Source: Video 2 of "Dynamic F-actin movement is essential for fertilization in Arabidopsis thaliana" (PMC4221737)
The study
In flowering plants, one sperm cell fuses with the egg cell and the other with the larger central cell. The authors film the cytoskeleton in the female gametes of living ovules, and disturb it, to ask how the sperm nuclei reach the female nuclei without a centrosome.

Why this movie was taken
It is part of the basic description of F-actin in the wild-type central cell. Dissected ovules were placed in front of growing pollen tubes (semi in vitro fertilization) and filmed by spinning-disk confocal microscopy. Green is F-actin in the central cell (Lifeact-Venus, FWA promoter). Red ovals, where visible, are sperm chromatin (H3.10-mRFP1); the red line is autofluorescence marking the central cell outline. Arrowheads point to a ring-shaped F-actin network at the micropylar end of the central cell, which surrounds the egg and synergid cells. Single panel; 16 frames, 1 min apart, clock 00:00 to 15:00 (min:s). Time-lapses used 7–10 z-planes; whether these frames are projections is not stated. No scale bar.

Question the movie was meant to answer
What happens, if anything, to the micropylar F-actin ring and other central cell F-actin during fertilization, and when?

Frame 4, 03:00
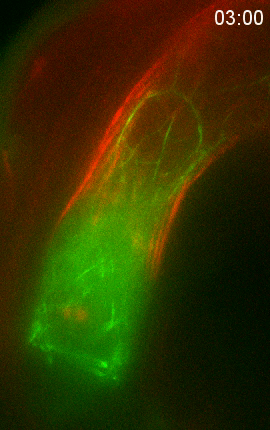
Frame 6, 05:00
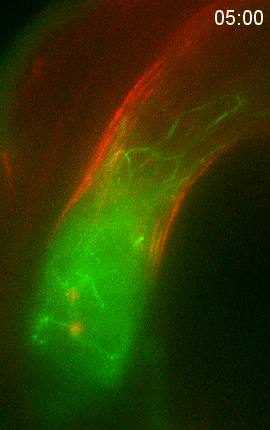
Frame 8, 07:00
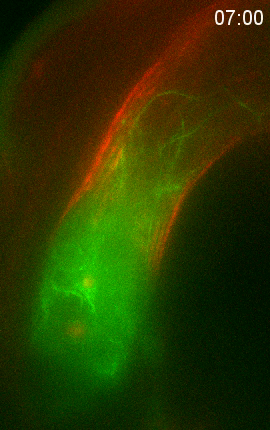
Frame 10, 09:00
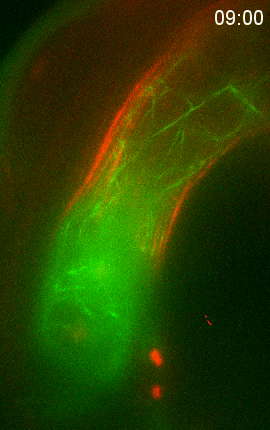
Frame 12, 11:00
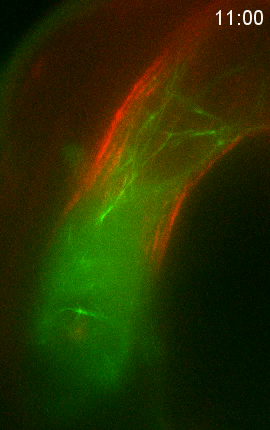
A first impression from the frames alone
The leading nucleus moves almost straight at nearly constant speed while its visible actin contacts change every minute, then stops abruptly. Seen: after one turn near 05:00, the leading H3.10-mRFP1 nucleus takes similar, only slightly shrinking steps along one oblique line from 05:00 to 09:00, judged by eye, then hardly moves by 10:00. Over the same minutes the brightest Lifeact lies around it, then on its micropylar side, then its chalazal side, then to one flank. Inference: if those bundles pulled or pushed it in turn, the path should jerk or bend. Smooth motion fits a steady driver such as whole-network inward flow or fine unresolved filaments, and weakens the earlier idea of alternating contacts. The abrupt stop fits arrival at the central cell nucleus, which is not visible.

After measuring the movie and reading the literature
Sperm nucleus travels steadily, then fades at arrival
In one of two filmed plant ovules, a sperm nucleus crossed the central cell in four nearly equal, nearly straight one-minute steps while the bright actin around it rearranged, then faded from view where it stopped, but one frame per minute is too slow to tell which actin force moved it.

Against the finding first: the uniform motion is seen in one of two cells, and the test its mechanism needs, nuclear velocity against local actin flow, cannot be run on these frames.

After double fertilization in Arabidopsis, one sperm nucleus must cross the central cell to the central cell nucleus. The first reader saw it move steadily and almost straight while the bright actin around it changed, then stop. From 05:00 to 09:00 it took steps of 10.2, 9.1, 9.7 and 8.5 pixels per minute. After drift correction, straightness is 0.99 and step variation about 10%. Meanwhile the surrounding Lifeact pattern was nearly new each minute (correlation −0.10 to 0.30), although actin was enriched at the nucleus.

The stop is less secure. It rests on one interval, 09:00 to 10:00, when the red spot was already fading; it is gone at 11:00. Over 07:00–10:00 it kept 18% of its signal and the egg-side nucleus 53%, so bleaching alone is not enough. Chromatin change at karyogamy, which Figure 2 makes plausible, or escape in depth would do this.

Does steadiness identify the driver? Barely. In a toy simulation, brief sideways pulls by one bundle at a time rarely gave so smooth a track, but pulls lasting one to two minutes sometimes did. A push from behind followed by a pull from ahead gives no bend at all. Visible bundle direction did not predict the next step here or in Video 1, which fits a distributed force, network flow or many fine aster filaments. Flow could not be measured because actin texture decorrelates between frames.

Video 1, the only other movie opened that contains sperm, does not repeat the uniformity: 0 of 17 overlapping four-step windows at one-minute sampling, and none at 120 or 150 s. Its nucleus is slower in pixels, about 1.8 per minute, with similar absolute scatter, but scales are uncalibrated.

The paper already proposes constant inward actin movement, controlled by ROP8 and myosin, with an aster that travels with the nucleus, and leaves direct contact unresolved. Its perturbation figures show arrested nuclei, not tracks. Reviews report the same idea for rice; tobacco and maize give 2.5–3 µm/min, close to a rough 2 µm/min here. What is left is a four-step trace in one cell: compatible with a known mechanism, not a test of it. Three-dimensional tracks every 5–10 s with a marked central cell nucleus would decide.

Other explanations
Probabilities overlap and are judgements.
1. Alternating bundle contacts, about 20%. In a toy simulation, single random-sector pulls lasting 3–30 s match the observed smoothness in at most 2% of runs; 60 s in 7.5%, 120 s in 26.5%. Stop–go motion matches in at most 3% up to 30 s, 9% at 60 s, 21.5% at 120 s. So only brief sideways alternation is weakened. A micropylar push followed by a chalazal pull gives the same direction and predicts no bend, so it is untouched.
2. Many unresolved aster filaments averaging their forces: a version of the lead explanation that cannot be separated from network flow; about 35% of the 70%.
3. Myosin cargo transport along a track, about 15%. For: Figure 2—figure supplement 1 shows tracks to the central cell nucleus. Against: DN-ROP8 halts migration although filaments look normal.
4. Projection or depth, about 25% for the stop and less for the line. Whether frames are projections is not stated; width changes at f9 and red vanishes at f12.
5. Chance: four even steps picked from one cell by eye. Not excluded; Video 1's windows give no support.
6. Whole-ovule drift as the motion: rejected, about 2 px against a 37 px path.

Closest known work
Nearest: PMC4221737 (source, opened): same cells; inward flow and aster carriage; no nuclear kinematics in the parts read.
PMC5320560 (opened): maize sperm nucleus about 3 µm/min, tobacco central cell about 2.5 µm/min, actin-dependent; mean velocities, not step uniformity. Comparing ring width with Figure 2—figure supplement 1 gives about 0.2 µm/px here, so roughly 2 µm/min: an estimate, as the movie has no scale.
PMC6491811 (review, opened): cites Ohnishi & Okamoto 2017 for rice egg cells, where a converging actin mesh carries the sperm nucleus; essentially this interpretation. The 2017 paper was not opened.
PMC10609895 (review, opened): same rice result, plus ROP8 and class XI myosin.
PMC8652256 (opened): Agave mega-cable wraps the sperm nucleus; a different structure, no speed found. It cites Ali et al. 2020 on myosin XI-G, not found in the searches and not read.
Left as new: a four-step kinematic trace in one cell.

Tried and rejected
Wall cross-correlation as drift for Video 1 ran up to 20 px along the wall (aperture problem); replaced by the actin ring, about 4 px. The upper-left green-edge tracker failed after f8 and was not used. A pixel-level green-to-red slope of 0.22–0.45 looked like bleed but is about 0 at mid-band scale. Gaussian fits at f12–f13 are spurious. Direct flow measurement was abandoned because texture decorrelates within one frame. Seeing the central cell nucleus as a shadow in smoothed green was inconclusive. Step-length matching of Video 1 by sampling every 120–150 s did not recover the smoothness.

